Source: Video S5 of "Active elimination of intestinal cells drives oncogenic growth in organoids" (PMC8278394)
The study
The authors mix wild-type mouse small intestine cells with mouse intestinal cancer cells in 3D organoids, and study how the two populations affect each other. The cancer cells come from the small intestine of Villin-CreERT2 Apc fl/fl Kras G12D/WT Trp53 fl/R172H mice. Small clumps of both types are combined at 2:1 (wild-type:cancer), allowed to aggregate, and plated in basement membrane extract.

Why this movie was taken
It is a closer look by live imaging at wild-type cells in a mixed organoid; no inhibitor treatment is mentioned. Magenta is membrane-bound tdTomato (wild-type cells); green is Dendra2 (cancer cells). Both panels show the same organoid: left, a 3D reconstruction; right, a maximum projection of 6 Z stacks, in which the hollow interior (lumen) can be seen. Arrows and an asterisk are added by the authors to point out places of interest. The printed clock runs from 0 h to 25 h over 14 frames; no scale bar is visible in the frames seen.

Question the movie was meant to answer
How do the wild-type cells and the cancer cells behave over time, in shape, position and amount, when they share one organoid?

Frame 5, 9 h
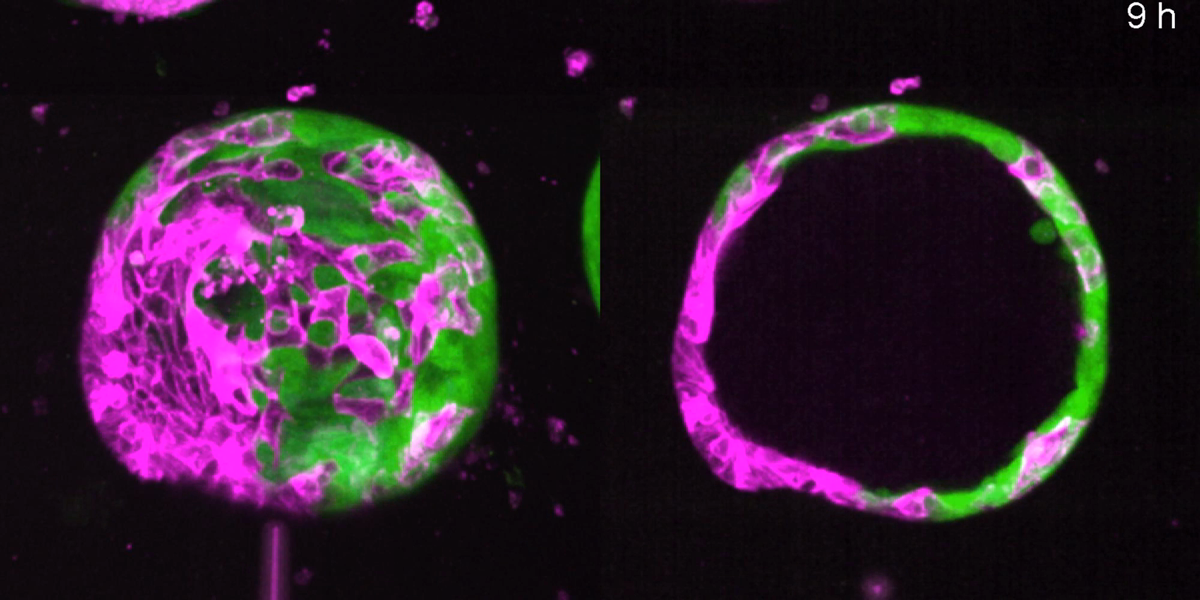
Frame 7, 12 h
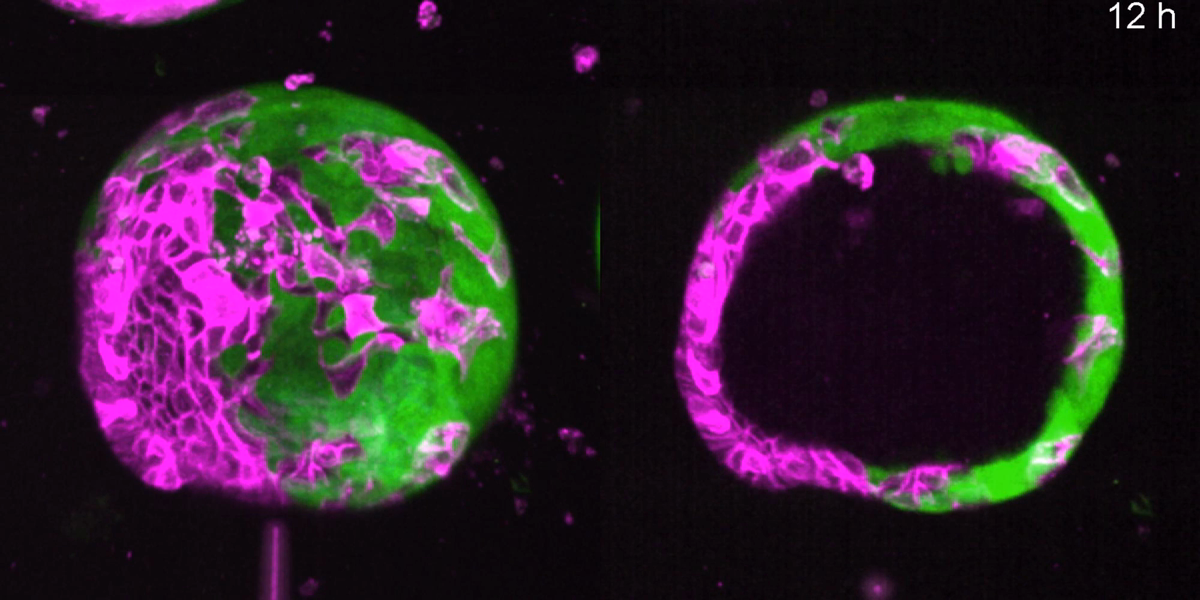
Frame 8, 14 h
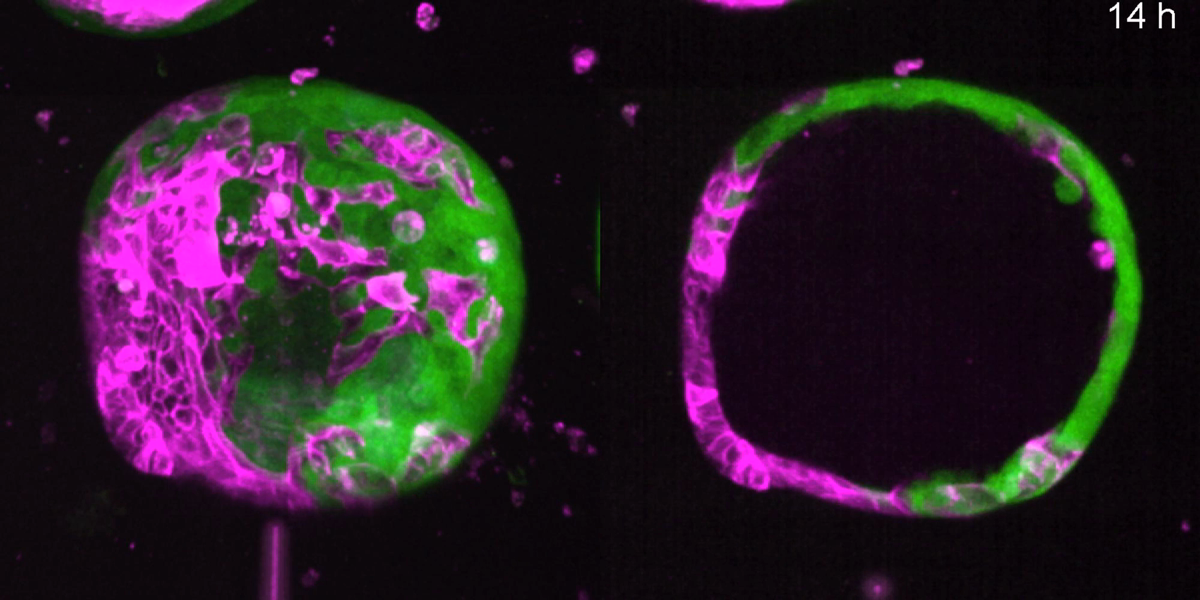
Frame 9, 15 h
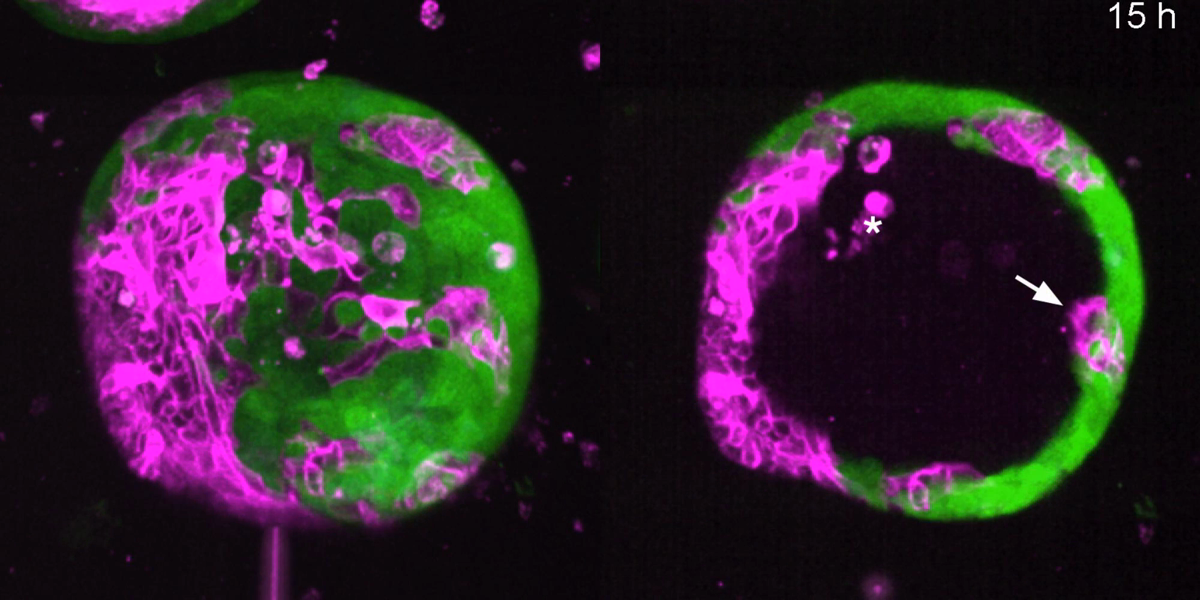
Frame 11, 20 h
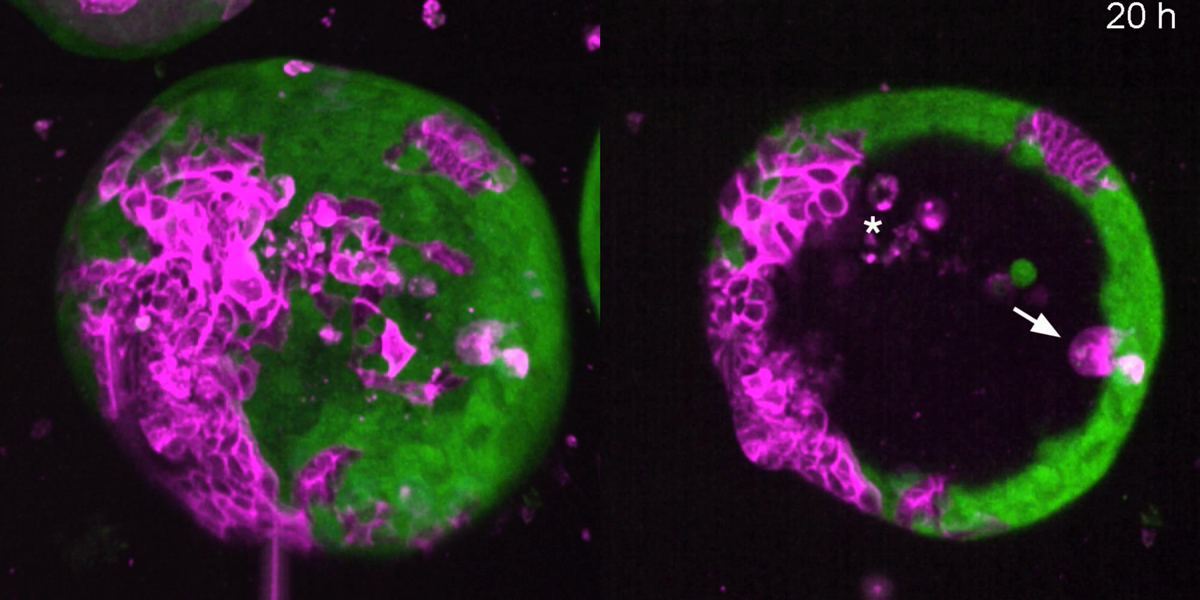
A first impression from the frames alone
One isolated, uniformly bright wild-type cell survives about 16 h inside cancer epithelium while repeatedly changing shape. Seen: a filled, very bright tdTomato body is oval at 9-10 h, star-shaped with concave edges at 12-15 h, drawn out at 17 h and kite-shaped at 20-25 h. It keeps nearly the same position while thinner neighbouring remnants retract or disappear. Most other wild-type cells show only membrane outlines. Inference: this may be one cell or a tight pair that resists elimination, perhaps a distinct lineage such as a secretory cell, or a cell with folded, membrane-rich contents. It argues against a simple rule that small, isolated remnants die first.

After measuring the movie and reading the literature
One bright normal cell persists among cancer cells
In one organoid, a single bright body made by normal gut cells was followed for about 16 hours among cancer cells while its outline changed, but it was clearly cut off from other normal cells only in the last three frames, and lone normal cells in another movie of the study lasted as long.

When normal gut cells share an organoid with cancer cells, many normal cells shrink or are pushed into the lumen. The first reader picked out one solid, bright tdTomato body that lasts from 9 to 25 h. It is one body in one organoid, without nuclei, death or lineage markers, so whether it is alive and why it lasts are untested.

The body is real. It appears in 10 of 10 frames and is the only compact bright object of similar size near its previous position each time. Its area falls about 19%, from 1253 to 1011 px, without a trend after 14 h. It is much brighter than surrounding normal-cell membrane (about 240 against 96-137), and although partly clipped it has internal texture. Its outline goes from oval to four-pointed, drawn out, then kite-shaped, with concave sides against green cells.

It probably sits in the epithelial wall. Green inside it is at most 0.29 of the surroundings in 9 of 10 frames. In frames 11-13, 14 of 34 other bright components keep at least 0.8; the rest, including a few small dots, also exclude green, so the test is helpful but not specific. Flat neighbours are dim, which argues against an en face membrane.

Two parts of the description fail. The body is clearly alone in only 3 of 10 frames (22-25 h); before that it touches other normal cells or is met by a strand. It also moves about one body width in each of two steps between 10 and 14 h, where identity is least certain.

Its survival is probably not exceptional. In the monolayer movie, 2 of 2 solitary normal cells that I checked lasted at least 17.5 h; one was still present after 26.2 h and the other vanished. In published modelling, death is a probability rising with contact with winners (PMC8137148), so one survivor cannot overturn a rule that isolated remnants die first.

A special cell type is a guess. A second filled body persists inside a normal-cell patch in the DMSO movie in 13 of 13 frames (11-23), so such bodies do not require isolation; but it shrinks by about 43% from frame 13 and rounds, which fits slow dying. A protocol for this system reports fewer Paneth cells in mixed organoids.

Figure 2D shows this movie only in the lumen projection, where the body is absent. Figure S1E and Video S4 show normal cells shrinking and being lost. I found no report of this body. The likeliest reading is a bright normal cell not yet eliminated, with an unexplained staining feature.

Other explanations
1) Dying, condensed or membrane-rich remnant still held in the wall (about 25%). For: very bright, no clear nucleus; 19% area loss; the mmc7 body shrinks about 43% and rounds. Against: near-level area after 14 h and an angular outline, unlike the arrowed island, which rounds and swells from 20 h. 
2) Flat en face membrane looking filled in projection (about 10%). For: it lies near the pole, where membranes face the camera. Against: flat neighbours there are dim (96-137 against about 240). 
3) Distinct, elimination-resistant lineage such as secretory (5% or less). For: odd staining; a second filled body in mmc7. Against: no marker; a protocol for this system reports fewer Paneth cells in mixed organoids (PMC8666359); no survival advantage was measured. 
4) Different bodies at different times (about 5%). Against: sole compact candidate nearby in each frame; weakest at 10-14 h. 
5) Luminal dead body (under 5%): green exclusion and absence from the 6-slice projection argue against it.

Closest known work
Nearest: PMC8278394 (source, passages opened): same system; WT cells shrink and are lost, remaining WT cells enter a fetal-like state. Left as new: only the description of one filled, bright body lasting 16 h, and a similar one in mmc7. 
PMC8666359 (protocol paper, passages opened): same system; reduced Paneth and stem cells; advises frames at most 1 h apart for single-cell tracking, which this movie does not meet. No lone-cell survival in the passages read. 
PMC8137148 (passages opened): in biochemical competition loser death is a probability that rises with the fraction of perimeter touching winners, so some surrounded cells can last. Differs: MDCK experiments and simulations. 
PMC6937314 and PMC8689363: search abstracts only, not checked for single-cell fate. Six searches returned no matching single-cell report.

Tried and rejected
Saturation as the whole explanation: rejected, since texture remains and neighbours are dim. Luminal debris: disfavoured by green exclusion, a test that separates some bodies (14 of 34 at 0.8 or more) but is not specific. Identity swap: not supported, but 10-14 h rests on the sole nearby candidate. Following it before 9 h: not possible. First segmentation failed at frame 5 and included strands at frames 8-9; redone in checks. mmc5 tracks break when components touch, so durations are minimum values; the segmented area of the 26.2 h cell varied from 150 to 647 px (median 489), so its size is steady only by eye. The search for comparable bodies in mmc2, mmc4 and mmc8 used sampled frames and fixed display thresholds, so absence is weak evidence.

